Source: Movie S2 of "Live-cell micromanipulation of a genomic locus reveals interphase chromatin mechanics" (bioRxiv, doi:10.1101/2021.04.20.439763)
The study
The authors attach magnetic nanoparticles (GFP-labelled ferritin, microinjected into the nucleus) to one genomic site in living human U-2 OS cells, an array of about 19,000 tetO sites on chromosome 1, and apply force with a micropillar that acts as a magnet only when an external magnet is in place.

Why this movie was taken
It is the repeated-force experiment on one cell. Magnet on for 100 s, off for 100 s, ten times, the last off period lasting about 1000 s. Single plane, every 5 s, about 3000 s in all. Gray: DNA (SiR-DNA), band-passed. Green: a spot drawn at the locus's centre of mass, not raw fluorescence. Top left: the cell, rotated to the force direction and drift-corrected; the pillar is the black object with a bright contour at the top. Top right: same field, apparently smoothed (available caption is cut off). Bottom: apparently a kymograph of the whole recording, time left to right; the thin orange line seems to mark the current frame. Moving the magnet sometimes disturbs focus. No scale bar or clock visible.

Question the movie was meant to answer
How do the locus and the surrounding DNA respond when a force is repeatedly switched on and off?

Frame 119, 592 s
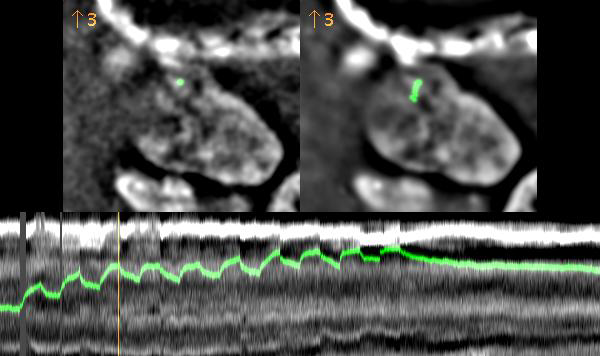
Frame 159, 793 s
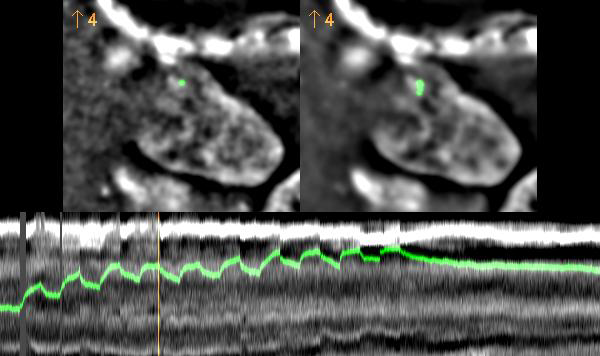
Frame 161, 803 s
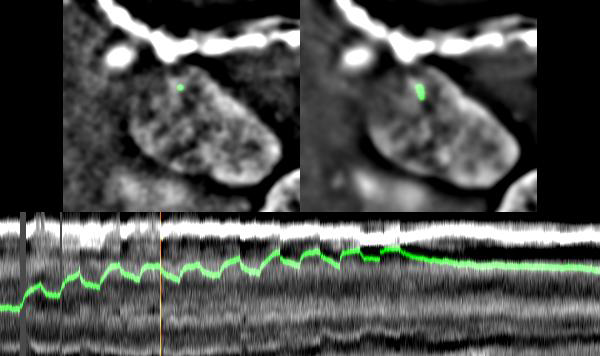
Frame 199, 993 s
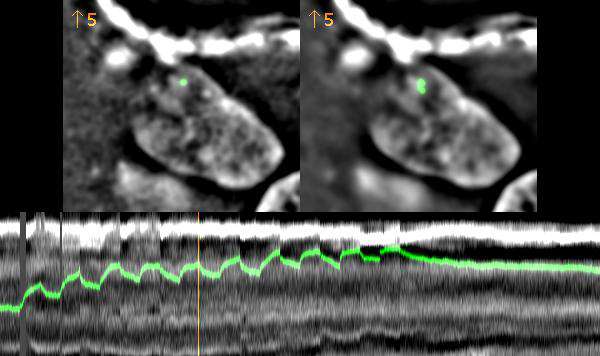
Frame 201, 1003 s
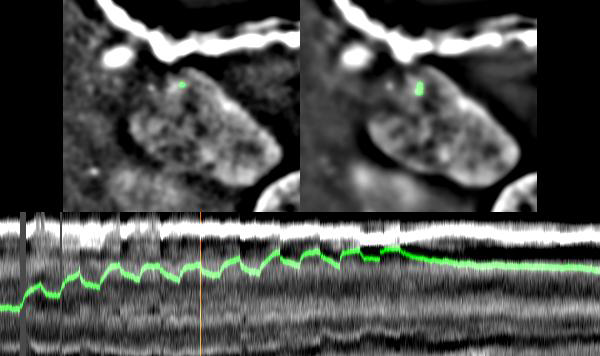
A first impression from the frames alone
Repeated loading first trains the chromatin to a closed loop, then it yields again. Seen: the third, fourth and fifth pulls stop at nearly the same peak, and the fourth is almost fully reversible. The sixth and seventh pulls, with the same 100 s timing, then pass that peak, and their advance creeps instead of levelling off. Known: a linear Rouse chain under repeated equal force has no stop that holds for three cycles and then gives way. Inference: a contact, entanglement or tether held and then failed or slipped, as in fatigue or delayed yielding. Stronger force nearer the pillar does not easily explain it, because the locus reached the same place three times without passing. Slow movement of the whole lobe, which starts at about the same time, accounts for roughly a third to a half of the new ground.

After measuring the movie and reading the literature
A chromatin obstacle stops the locus, then gives
In one cell, a magnetically pulled gene locus stopped at the same place in three successive pulls and passed it in later ones; the authors already report this stop as an internal obstacle, and whether the obstacle weakened or was simply loaded harder cannot be settled from this recording.

A tetO array on chromosome 1 was pulled towards a magnetic pillar ten times, 100 s on and 100 s off, in one cell. The first reader saw pulls 3-5 stop at one place and pulls 6-7 go past, and proposed training followed by fatigue.

The stop is real. Pulls 3, 4 and 5 end at 43.2, 42.8 and 43.6 px (about 5.6 um), against 49.5 and 55.8 px in pulls 6 and 7. Training is not supported: recoil as a share of rise is 68, 100 and 72% in pulls 3-5, so one cycle of three closes. Passage in pull 6 depends on the reference: relative to the left lobe it only regains the pull-3 height. Pull 7 passes in all four reference frames. Correction also widens the spread of the three stops to 1.5-3.4 px, and a focus change between pulls 4 and 5 limits it.

Equal stops do not by themselves mean equal load, because a chain already stretched pulls back less at the same point. Inverting the trajectory with a free Rouse chain leaves 0.84, 1.31, 1.35, 1.64 and 2.14 pN unexplained in pulls 3-7, which would let an unchanged obstacle fail late. Two tests weaken that. With drag from surrounding chromatin fitted, the residual rises into pulls 4-5 but then falls: -0.02, 0.77, 0.71, 0.51, 0.31 pN. A fixed-threshold wall gives the observed order in only 7 of 341 parameter pairs. So rising load between pull 3 and pull 4 is consistent across models; what let the locus pass in pull 6 is not determined. Rising load, movement of the lobe, and weakening all remain. In Movie S1, 2 of 4 cells hold and then move on under one uninterrupted pull, so cycling is not needed for that behaviour, although those tracks are not corrected for local motion.

The authors already report the core finding. Fig. 3A draws a line over the peaks of pulls 3-5 and marks an obstacle; Fig. 3E gives a 39 kBT barrier; the text places it at a high-to-low DNA-density transition. Fig. S8A shows the plateau-free Rouse response, and Fig. S7A replots the track. A modelling footnote mentions a breakable bond but does not test it. Fatigue is not discussed in what I read. The nearest other paper opened, PMC3471959, describes beads caged and hopping above a threshold force in nuclei. What is left as new is small: the frame dependence of pull 6, and the finding that the load at passage depends on the drag model.

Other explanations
1) Weakening, slip or remodelling of the contact (the reader's fatigue). For: P4 and P5 loads are nearly equal in the free and glove models; P5 already creeps; in the drag-corrected model load in P6 is lower than in P5. Against: free-Rouse load rises in P6 in every variant; the P6 zone estimate is 4 frames; one event. About 20%.
2) Lobe carries the stop towards the pillar, or the locus takes another path. For: P6 equals P3 in the left-lobe frame; the locus lies about 8 px to the right of its start in P3-P5. Against: P7 passes in 4 of 4 frames. About 25% as main cause of passage.
3) Rising load on a fixed obstacle. For and against as above. About 40%.
4) Artefact of tracking, focus or drift correction. For: focus step between P4 and P5. Against: the three ends coincide across it, and the authors' plot shows the same. About 3%.
5) Stronger force near the pillar alone, free chain. Against: the simulation has no plateau and overshoots (7.9 um in P4, 12.4 um in P5). Rejected.

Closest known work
Source preprint 10.1101/2021.04.20.439763, opened: same cell, same three equal peaks, same obstacle reading and an energy estimate. Left as new here: recoil ratio per cycle, dependence of P6 on the reference frame, and the model dependence of the load at passage; all small.
PMC3471959 (2012), opened, passages read: injected micron beads in nuclei are caged and hop above a threshold force, ATP-dependent, read as a yield stress. Same: hold then release under force in living nuclei. Differs: a bead rather than a locus, cage-sized hops, and no repeated cycles to one stop in the passages read.
PMC4552938: seen in search only, not opened.
Searches on repeated force and fatigue gave nothing closer.

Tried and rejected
Free Rouse with position-dependent force: no plateau. Fixed-threshold wall: right sequence in 7 of 341 parameter pairs, so not a robust explanation. My earlier statement that load rises in P6 in every variant held only for free-Rouse variants; the glove model with fitted drag contradicts it, and my earlier 75% for rising load is withdrawn. With drag fitted in the left-lobe frame the last-40-s residuals are -0.25, 0.71, 0.94, 0.82, 0.45; upper lobe -0.09, 0.69, 0.86, 0.75, 0.23. My fitted drag (0.10-0.13/um) differs from the paper's 4%/um, so my implementation may not match theirs. First averaged template match mixed focal states and was replaced by a check.

